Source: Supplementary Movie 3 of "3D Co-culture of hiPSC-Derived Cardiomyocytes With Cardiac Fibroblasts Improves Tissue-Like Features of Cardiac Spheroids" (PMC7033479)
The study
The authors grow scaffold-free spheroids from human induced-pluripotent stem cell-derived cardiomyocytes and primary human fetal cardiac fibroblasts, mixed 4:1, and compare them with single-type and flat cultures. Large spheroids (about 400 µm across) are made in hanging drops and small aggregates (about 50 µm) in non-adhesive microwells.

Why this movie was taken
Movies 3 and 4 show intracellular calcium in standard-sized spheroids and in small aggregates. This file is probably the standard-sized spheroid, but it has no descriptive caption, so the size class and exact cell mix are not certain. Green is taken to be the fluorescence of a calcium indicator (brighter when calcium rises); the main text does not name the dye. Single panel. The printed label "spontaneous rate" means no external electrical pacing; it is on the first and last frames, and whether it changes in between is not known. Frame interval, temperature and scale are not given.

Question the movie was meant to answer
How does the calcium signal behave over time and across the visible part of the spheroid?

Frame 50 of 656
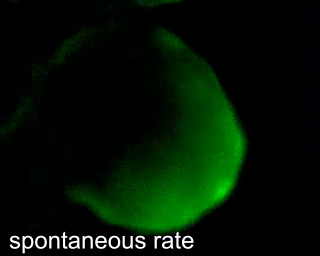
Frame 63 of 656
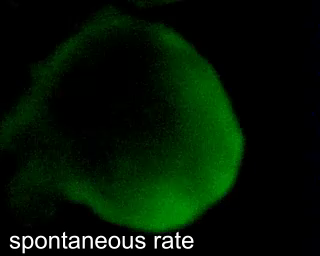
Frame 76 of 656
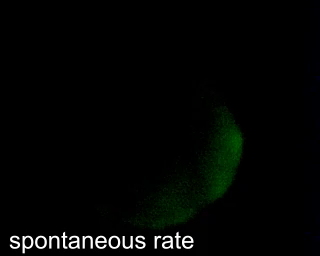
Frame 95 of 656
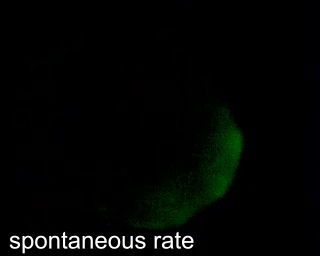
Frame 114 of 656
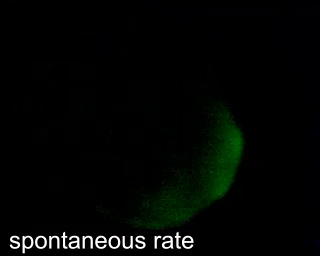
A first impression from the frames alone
Calcium rises together but decays in a spatial order: far side first, near rim later, so the same near-rim brightness goes with different far-side brightness on the way up and on the way down. Seen: on the upstroke (frames 63, 120, 198) the far margin and side lobe are clearly lit while the near rim is still climbing. On the decline (50, 146, 165, 203, 240) the near rim is as bright or brighter, but the far margin is mostly gone. A fixed display cutoff on tissue with one shared time course cannot give this rise-fall difference. Inference: the regions activate almost together but differ in action potential duration, SERCA or exchanger clearance, cell maturity or fibroblast load. Movement of the far side out of focus during contraction is the main rival.

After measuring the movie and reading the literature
Heart spheroid's dim side loses calcium signal first
In one beating ball of human heart cells the dim far side glows while calcium is rising but is nearly dark at the same near-rim brightness on the way down, in all 45 beats that could be compared; a tiny head start of the far side plus a black display cutoff explains this at least as well as regionally different calcium clearance.

The decisive biological tests (contraction block, ratiometric dye, voltage map, unclipped images) cannot be run on this file, and the one test of kinetics that could be run went against the first reader's cause for the far side.

What is seen: this spheroid flashes about every 19.1 frames, then every 9.5 frames after the label changes to '2Hz electrical pacing' at frame 275. At matched right-rim brightness the far margin is brighter on the rise than on the fall in 14 of 14 spontaneous beats and in all 31 comparable paced beats of 38. At one bottom-rim level the left margin reads 26 rising and 5 falling, the lobe 18 and 0. A fixed display curve on tissue sharing one waveform with the same timing cannot do this, so the observation stands.

What it means is open. The regions light within the same sampled phase, but that resolves no better than a fraction of a frame; peaks run from 1.7 frames in the lobe to 3.6 at the right rim. The far side is black at rest, so its decay cannot be measured. When models are fitted to half the beats and tested on the rest, a small far-side lead plus the black cutoff beats a faster far-side decay: left 4.4 vs 8.0% error, top-left 3.2 vs 6.7, lobe 4.8 vs 14.1. Against that account, it predicts far light before onset, where none is seen in the few frames available. The two may combine.

The right rim differs. It is not clipped, and a slower fall beats a delay there (2.1 vs 4.8%). Yet a 5-pixel shift can change it from 123 to 94-131, and the slowest rim tiles have high resting light, so motion or dye load could contribute. Sideways motion cannot explain the far side: the same shift leaves its left margin at 39-46. Motion in depth is untested. Tissue at the top edge, which I first used as a dim control, gives opposite answers against different rim regions and was withdrawn.

Video 4's small aggregate fires in separate parts, and Videos 1-2 are brightfield, so none can repeat the test. The paper says only 'regular signals', with one near-rim trace and one line kymograph. Its 25 frames per second disagrees with the 2 Hz label, so I give frames, not milliseconds.

Recovery gradients in nearly synchronous tissue are known in human engineered heart tissue (PMC13710728) and mouse ventricle (PMC6117587). What is left here is one spheroid with a robust but unexplained asymmetry.

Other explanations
1) Regionally different calcium clearance or action potential duration, alone or added to a lead (about 25%). For: no far light before onset; right-rim slower fall; tau 3.3 vs 6.0 at matched peak brightness in interior rim tiles. Against: held-out fits for left, top-left, lobe, top-right, mid-right and botL favour lead plus cutoff. SERCA, exchanger, maturity, fibroblast load: no evidence.
2) Contraction moving tissue (about 15% as main cause). For: outlines move about 1-4 px; texture registration gave up to 5 px at rest, though confounded by brightness change; 5 px shifts change nearR from 123 to 94-131. Against for the far side: 5 px shifts change left only 39-46, topL 41-47, lobe 22-29, while far-half light falls about 95% and near-half about 28%. Movement in depth with scattering, shading or confocal detection is untested, and a cutoff would amplify it.
3) Uneven dye load buffering calcium at the near rim (about 10%). For: slowest tiles have high resting light. Against: tau is not set by peak brightness alone. Untested.
4) Auto-gain or shifting black level, or blending of clipped frames (about 5%). Against: different unclipped time constants at similar brightness; fractions of peak in frame 63 run 0.05-0.68 rather than one shared mix.
The tissue at the top edge is not a clean control: compared with nearB it is not brighter on the rise (13/20), but compared with the right rim it is, in 17 of 17 spontaneous and 18 of 32 paced pairs, and it lags at onset.

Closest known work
PMC13710728 (opened), nearest: human iPSC engineered heart tissue with voltage and calcium mapping; control tissue shows a clear action potential duration gradient, longer toward the heads, stable from beat to beat with near-simultaneous activation. Same: near-synchronous start with spatially ordered recovery in hiPSC tissue. Differs: strip tissue, quantified voltage duration.
PMC6117587 (opened): mouse ventricular slices at 2 Hz with blebbistatin, longer calcium transients in endocardium than epicardium.
PMC5929561 (opened): fused cardiac spheroids, action potentials cross myocyte tissue within 20 ms; supports the plausibility of a sub-frame lead.
PMC5754453 (opened): Fluo-4 with contraction in hiPSC-CMs; not regional. PMC10659987 (opened): discusses dye buffering. PMC9917890 (abstract opening only): regional calcium cycling in sheep left atrium.
Left as new: only an unexplained rise-fall asymmetry in one scaffold-free hiPSC spheroid; no regional calcium decay map of such a spheroid appeared in my 9 searches.

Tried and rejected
My own first reading, that regional decay best explains the far side, was lowered after the held-out test. The top-edge tissue as a dim control was withdrawn. Exponential tau for far margins rejected because clipped to 0; first tail fits failed from phase wrap and were redone. Half-height fall times not used as proof, since tile fall time rises with brightness as a cutoff would make it. The stretched-decay model fits the lobe badly (13.6%; 14.1% held out). Paced phase-folding too coarse. Texture registration at rest confounded by brightness. Very late edge tiles treated as possible rim motion. My Video 4 boxes partly missed the lower-right cell mass.

